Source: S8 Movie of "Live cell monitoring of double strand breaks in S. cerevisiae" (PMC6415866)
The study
The authors tag DNA-repair and checkpoint proteins with fluorescent proteins in living budding yeast, cut chromosomes at known sites, and follow where the double-strand breaks (DSBs) are in the nucleus and whether Rad52 or microtubules influence this.

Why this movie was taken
It is one of a set of time courses of the same strain, VE290, which has wild-type RAD52 and three cut sites for HO endonuclease on three different chromosomes. HO was switched on with galactose 3 h before imaging. Ddc2, a checkpoint protein that binds near DSBs, is fused to GFP (green; the caption does not say whether the standard or the monomeric version), so bright green foci mark broken DNA. There is one green channel and one panel. Imaging was by spinning disk confocal; z-slices were 0.5 µm apart, and images for presentation were maximum projections. The printed clock runs from 00:00 to 05:20 (apparently min:s), 33 frames, so about 10 s apart. Scale bar 5 µm.

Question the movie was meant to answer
How do the number and position of Ddc2-GFP foci in a cell with three DSBs behave over several minutes?

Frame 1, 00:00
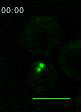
This budding yeast cell is managing broken chromosomes. HO endonuclease, induced by galactose 3 h earlier, can cut three sites on three different chromosomes. From other work, nucleases then resect the DNA ends, RPA coats the exposed single strands, and Ddc2 binds RPA and brings in its partner kinase Mec1 (the yeast ATR). Many Ddc2-GFP molecules gather on each resected end, so a break appears as a focus, and Mec1 signalling typically holds cells before anaphase as large-budded cells. Rad52, wild-type here, acts on the same RPA-coated DNA to promote recombination, and the study asks whether it influences where breaks lie. The movie tests whether breaks stay apart, meet or separate as chromatin moves inside the nucleus.

The checkpoint protein is already concentrated at damage: two Ddc2-GFP foci lie about 0.7 µm apart, close enough to share one nucleus, with only faint signal elsewhere. The cell outline is dim but suggests two lobes, with the foci in one of them near the presumed neck, which would fit a large-budded arrested cell. Two foci for three possible breaks could mean that two breaks share the brighter focus, that they merely overlap in projection, or that one site is uncut or poorly loaded. Brightness alone cannot decide, because longer resection also recruits more Ddc2.

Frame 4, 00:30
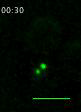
The two broken sites are jostling within the nucleus, neither pairing nor steadily drifting apart. The Ddc2 foci go from about 0.7 µm apart to 0.9, back to 0.6, then to 1.0 µm with a dark gap between them, all in 30 s. Drift of the whole cell cannot change their spacing, so the sites moved relative to each other, or nuclear rotation altered the projected distance. Steps of 0.2–0.4 µm in 10 s are plausible for yeast chromatin, a polymer agitated by thermal and ATP-dependent forces and restrained by tethers such as centromeres and telomeres. This reversal needs no directed pulling, though it cannot exclude brief microtubule-driven tugs.

Both foci persist, so Ddc2 stays concentrated at the damage as the chromatin moves. The brighter focus does not split even when the pair is farthest apart: if it holds two breaks, they stayed within the resolution limit here. The dim cell background has faded, probably from bleaching, so small brightness changes do not show Ddc2 loss.

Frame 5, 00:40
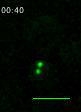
The two broken sites are moving independently: one makes a large step while the other stays almost still. The brighter Ddc2 focus shifts about 0.45 µm in 10 s and the dimmer one less than 0.1 µm, so the line between them turns by nearly 30° while their spacing stays near 1 µm. Drift of the whole cell or nucleus would have carried both, so the simplest reading is that the brighter site's chromatin moved within the nucleus. Nuclear rotation combined with drift could mimic this. The step is large for 10 s but still plausible for loosely tethered chromatin, and a single step cannot separate random motion from a brief pull.

The foci are now closer in brightness, but no third focus appears. A shift in depth relative to the 0.5 µm slices could cause that, so it is not evidence that Ddc2, or a hidden third break, passed from one focus to the other.

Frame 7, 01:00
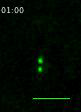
The two broken sites now move partly together, as they would if the whole nucleus were shifting toward the neck, while their own chromatin motion continues. Over the first 10 s the Ddc2 foci step about 0.2 µm each in different directions, turning the line between them by roughly 15° with little change in spacing. Over the next 10 s both go toward the presumed neck, the brighter one about 0.4 µm and the other about 0.2 µm, leaving them about 1.2 µm apart, the widest so far.

The shared part could be nuclear movement, which in budding yeast before anaphase can be driven by cytoplasmic microtubules and dynein. The cell outline is now too faint to rule out that the whole cell moved by this small amount. The unequal part fits continued chromatin jostling or nuclear rotation. The spacing still fits within one yeast nucleus, typically about 2 µm across, so this is not evidence of chromosome segregation. Still only two foci are resolved.

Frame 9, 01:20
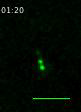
The two broken sites draw closer again without merging, so the widening seen up to 01:00 was not the start of steady separation. Their Ddc2 foci go from about 1.2 µm apart to about 0.8 µm, mostly because the site farther from the neck steps 0.3–0.4 µm toward the other in the first 10 s and then barely moves. That fits restrained chromatin motion, although nuclear rotation could also shorten the projected distance. The two foci also exchange rank: the site nearer the neck, brighter until now, dims by roughly 15% while the other brightens by about as much. Opposite shifts in depth, or a loosely held third break passing between them, could do this; the focus cannot gain much new resected DNA in 10 s.

At 01:20 a faint Ddc2 patch appears about 1.3 µm beyond the nearer focus, roughly in line with the pair and just past the constriction seen in the early outline. It could be the third break, blurred by movement or at a less favourable depth, or unbound Ddc2 in part of a nucleus reaching through the neck. Together the three signals span about 2.1 µm, which one nucleus could hold. Seen in only one frame, the patch is not yet proof that a break separated from either bright focus.

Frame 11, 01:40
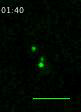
The cell now shows three separate Ddc2 foci, one for each possible HO cut, and the outlying break lies past the constriction between the lobes, so part of the nucleus has probably been drawn through the neck. The faint patch at 01:20 was therefore probably damage-bound Ddc2. By 01:30 the outlier is a compact focus; it then brightens and stays nearly still, about 1.8 µm from its nearer neighbour and 2.4 µm from the brightest. The other two remain about 0.8 µm apart on the original side, and the faint cell outline has not shifted along the mother–bud axis enough to explain the crossing.

Resection in other work runs at about 3.5 kb per hour (PMC4446447), roughly one nucleotide per second, too slow to build a new focus this fast, so already resected DNA moved into view. The middle focus loses about 40% of its signal as the outlier appears, while the total of all foci stays within about 5%. That fits two breaks sharing the middle focus until one left, better than a break rising from outside the imaged depth, which should have added signal; uneven detection with depth keeps this from being proof.

If it left, it covered nearly 2 µm in 10–20 s, against steps of at most 0.5 µm before, which suggests a pull, perhaps by microtubules. Microtubules and nuclear envelope are unlabelled, so that remains a guess.

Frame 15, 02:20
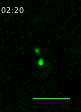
The outlying break moves farther past the neck and then back toward it, while the other two come together until they can no longer be told apart. The outlying Ddc2 focus goes from about 2.4 µm from the brightest at 01:40 to 2.7 µm at 02:00 in steps of about 0.2 µm, then back to about 1.7 µm within 20 s, mostly through its own larger steps of 0.4–0.5 µm. A reversal like this argues against anaphase segregation. It is still on the far side of the constriction, while the pair and a dim Ddc2 haze, probably unbound nuclear protein, remain on the original side. A 2.7 µm span is large for a round yeast nucleus, so the nucleus was probably stretched through the neck and then partly relaxed; dynein pulling on astral microtubules is known to move preanaphase spindles into the neck (PMC6080947), but neither envelope nor microtubules are marked here.

The close pair narrows from about 0.8 µm to 0.6 µm, then becomes one slightly elongated focus. These breaks may have met, or merely line up in depth; one frame cannot show Rad52-dependent clustering. The cell probably still has three breaks, so focus number alone undercounts them. The faint tail from the outlier toward the pair could be trailing Ddc2-coated DNA or movement during the z-stack.

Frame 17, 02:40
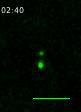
The outlying break swings around the other two rather than rejoining them. Its Ddc2 focus steps almost 0.6 µm sideways in 10 s while the brighter one shifts about 0.2 µm, turning the line between them by roughly 20° with spacing still near 1.6 µm. Both then move about 0.2 µm in the same direction. The turn could be chromatin moving or the nucleus rotating; the shared step fits movement of the nucleus or the whole cell. The inward return has paused, and 1.6 µm fits easily inside one nucleus.

The other two breaks probably remain close, because the bright focus has not split over 20 s but keeps a faint shoulder toward the outlier. That makes a fleeting overlap less likely, but lasting alignment in depth is still possible, and this is too brief to show a stable, Rad52-dependent association. The outlier's tail is gone, so motion during the z-stack now looks likelier than a persistent DNA strand.

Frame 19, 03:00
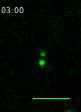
The nucleus seems to be regaining a compact arrangement: the gap between the outlying break and the others resumes closing, this time because the bright site moves toward the neck and the outlier. The brighter Ddc2 focus steps about 0.3 µm inward in the first 10 s while the outlier shifts only about 0.1 µm. Both then slow, leaving them about 1.2 µm apart, less than half the 2.7 µm maximum at 02:00. Recoil of a stretched nucleus or tethered chromatin could draw them together, but random motion, or rotation combined with drift, remains possible. The return further weakens the case for chromosome segregation.

The bright focus stays unsplit through its step, as expected if two breaks travel together; they have now been unresolved for about 40 s. It is still drawn out, about 1.3 times longer than wide, at 02:50, but round by 03:00, so if it holds two breaks they have come closer or now lie one above the other. Staying close for longer makes chance overlap less likely but does not show Rad52-dependent joining.

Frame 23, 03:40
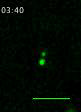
The broken sites have stopped closing in and now wander within a smaller range, as expected of tethered chromatin no longer under a strong pull. The spacing between the outlying Ddc2 focus and the bright one dips from about 1.2 to 1.0 µm, then settles near 1.1 µm. The line between them swings by about 20° over the first 20 s, then mostly swings back. The two sites move in opposite directions during the swing, so drift alone cannot explain it; the nucleus may be rocking, or each site jostling within it. Steps are now below 0.2 µm per 10 s, against 0.4–0.6 µm during the earlier excursion, so any force stretching the nucleus has probably eased. The outlier has not come back fully, however: it still lies just past the early constriction, with the bright focus on the other side, so the nucleus may be resting astride the neck.

The bright focus stays unsplit, now for about 80 s, and stays nearly round, making chance alignment of two breaks less likely without excluding it. Despite wild-type Rad52, the outlier remains separate at this distance.

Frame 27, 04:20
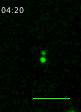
The broken sites keep wandering within a limited range, ending a little closer without joining. The spacing between the outlying Ddc2 focus and the bright one widens from about 1.1 to 1.2 µm by 04:00, then falls to about 0.9 µm. Almost all the narrowing comes from the bright site, which moves about 0.3 µm toward the neck and an outlier that hardly shifts. Drift alone cannot explain this; restrained chromatin motion can, although nuclear rotation could also shorten the projection. Steps stay below 0.2 µm per 10 s, with no new sign of a strong pull.

At 03:50 a small Ddc2 signal sits about 0.6 µm from the bright focus, on the side facing the outlier. It is nearly as bright as the middle focus was during the excursion and far above background, so it is probably the third break briefly emerging. In another cell of this strain in the same series, a dim third focus likewise comes and goes beside two bright ones. It is resolved in only one frame, so movement during the z-stack remains possible. By 04:20 the bright focus is compact and round. If two breaks share it, they are probably loosely neighbouring rather than firmly joined.

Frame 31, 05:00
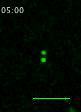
The broken sites are now in their quietest phase so far, neither joining nor separating. After a slight widening by 04:30, the two Ddc2 foci stay about 1.0 µm apart, and each shifts by roughly 0.1 µm or less per 10 s, near the limit of what can be measured here. Motion has shrunk in stages, from typical steps of about 0.2 µm up to 02:30 to under 0.1 µm now. That fits a force on the nucleus, perhaps from microtubules, that has eased and left tethered chromatin to jostle locally, or a nucleus held still by the neck. A run of small random steps, or a cell slowed by repeated illumination, could look the same.

From 04:50 the outlying focus brightens while the bright one becomes smaller, so they look more alike. Small movements in depth could cause this, and 10–20 s is probably too short for resection to change Ddc2 loading much. It does weaken brightness as support for two breaks sharing one focus; the third break might instead be poorly detected. At this spacing, wild-type Rad52 has still not brought the resolved sites together.

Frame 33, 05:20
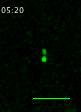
The broken sites stay apart to the end, and their last movement is a shared one. The two Ddc2 foci barely move for 10 s, then both shift about 0.1–0.15 µm in the same direction, keeping their spacing near 1.0 µm. A common step with unchanged spacing points to slight movement of the nucleus or whole cell rather than independent chromatin motion. The dimmer focus fades and lengthens in the last frame, which probably reflects movement during the z-stack or a change in depth, because it is too sudden for a change in resection and appears only once.

Over these five minutes, Ddc2 remained at the damage while the sites moved from restrained jostling through a brief, partly reversed excursion to 2.7 µm and then to a calm separation. One site went past the early constriction and stayed there, so the nucleus probably ends lying across the neck. Three foci were clearly resolved only around that excursion, so two foci do not rule out three breaks. Wild-type Rad52 did not gather all the detectable breaks into one focus here, though whether two share a focus remains unresolved.

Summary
The cell carries HO-cut chromosomes, and the checkpoint protein Ddc2 marks them. From other work, Ddc2 binds RPA-coated resected DNA together with the kinase Mec1, holding cells before anaphase. Ddc2-GFP is already focal at 00:00 and stays so to the end, so checkpoint protein remains on the damage as the chromatin moves. From 00:00 to 01:00 two foci jostle 0.6–1.2 µm apart, as expected of tethered chromatin; at 01:10 they exchange rank in brightness. Around 01:20–01:40 an outlying third focus appears past the constriction between the lobes, reaching 2.7 µm from the brightest at 02:00. The total focal signal barely changes, so it more likely split from the dimming middle focus than rose from outside the imaged depth. The nucleus was probably stretched through the neck, perhaps by microtubules. By 02:20 the outlier is returning (1.7 µm) and the other two have become one bright focus. From 03:00 the two remaining foci settle at about 0.9–1.2 µm, one on each side of the early constriction, with motion declining to its quietest near 05:00, and finish about 1.0 µm apart. Reversal without lasting separation argues against chromosome segregation.

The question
The movie answers this partly. Focus number changes within tens of seconds: two at 00:00–01:00, three resolved from 01:30 until two overlapped at about 02:20, then two to 05:20 apart from a brief third signal at 03:50. Position also changes: foci approach and separate, over 0.6–2.7 µm. The three breaks never all gathered into one resolved focus, although Rad52 is wild-type. A single snapshot can therefore undercount breaks. The movie cannot show whether two breaks truly associate in the bright focus, overlap in depth, or whether one leaves detection. In two companion *rad52Δ* movies foci also draw together and separate, so such motion need not depend on Rad52, but these few cells cannot measure its effect, and there is no microtubule comparison here.

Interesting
1. The outlier's excursion points along the presumed mother–bud axis, and by 05:20 the two foci lie about 1.6 µm nearer the other lobe than the original pair. The faint outline moves at most about 0.3 µm along that axis, so drift of the cell explains little of this, and the nucleus probably moved into the neck. Confidence is moderate, because the outline is dim and the envelope unmarked. Test: label nuclear envelope, bud neck and tubulin; compare nocodazole and *dyn1Δ*.

2. No more than three foci are resolved, even during the excursion, although each cut has two ends and replicated chromosomes may both be cut. Ends and sisters may stay held together, perhaps by MRX and cohesin. Confidence is low, given the resolution. Test: differently labelled arrays flanking one cut, in *mre11Δ* or cohesin-depleted cells.

3. The sites grow steadily quieter after the excursion: typical steps fall from about 0.2 µm per 10 s up to 02:30 to under 0.05 µm by the end. A force on the nucleus may have eased, or the neck may hold the nucleus still. Confidence is low, since illumination damage or chance could do the same; in other work a single Ddc2-marked break roams a radius of about 1 µm (PMC12325611). Test: track breaks, uncut loci and spindle poles together in many cells, varying light dose.

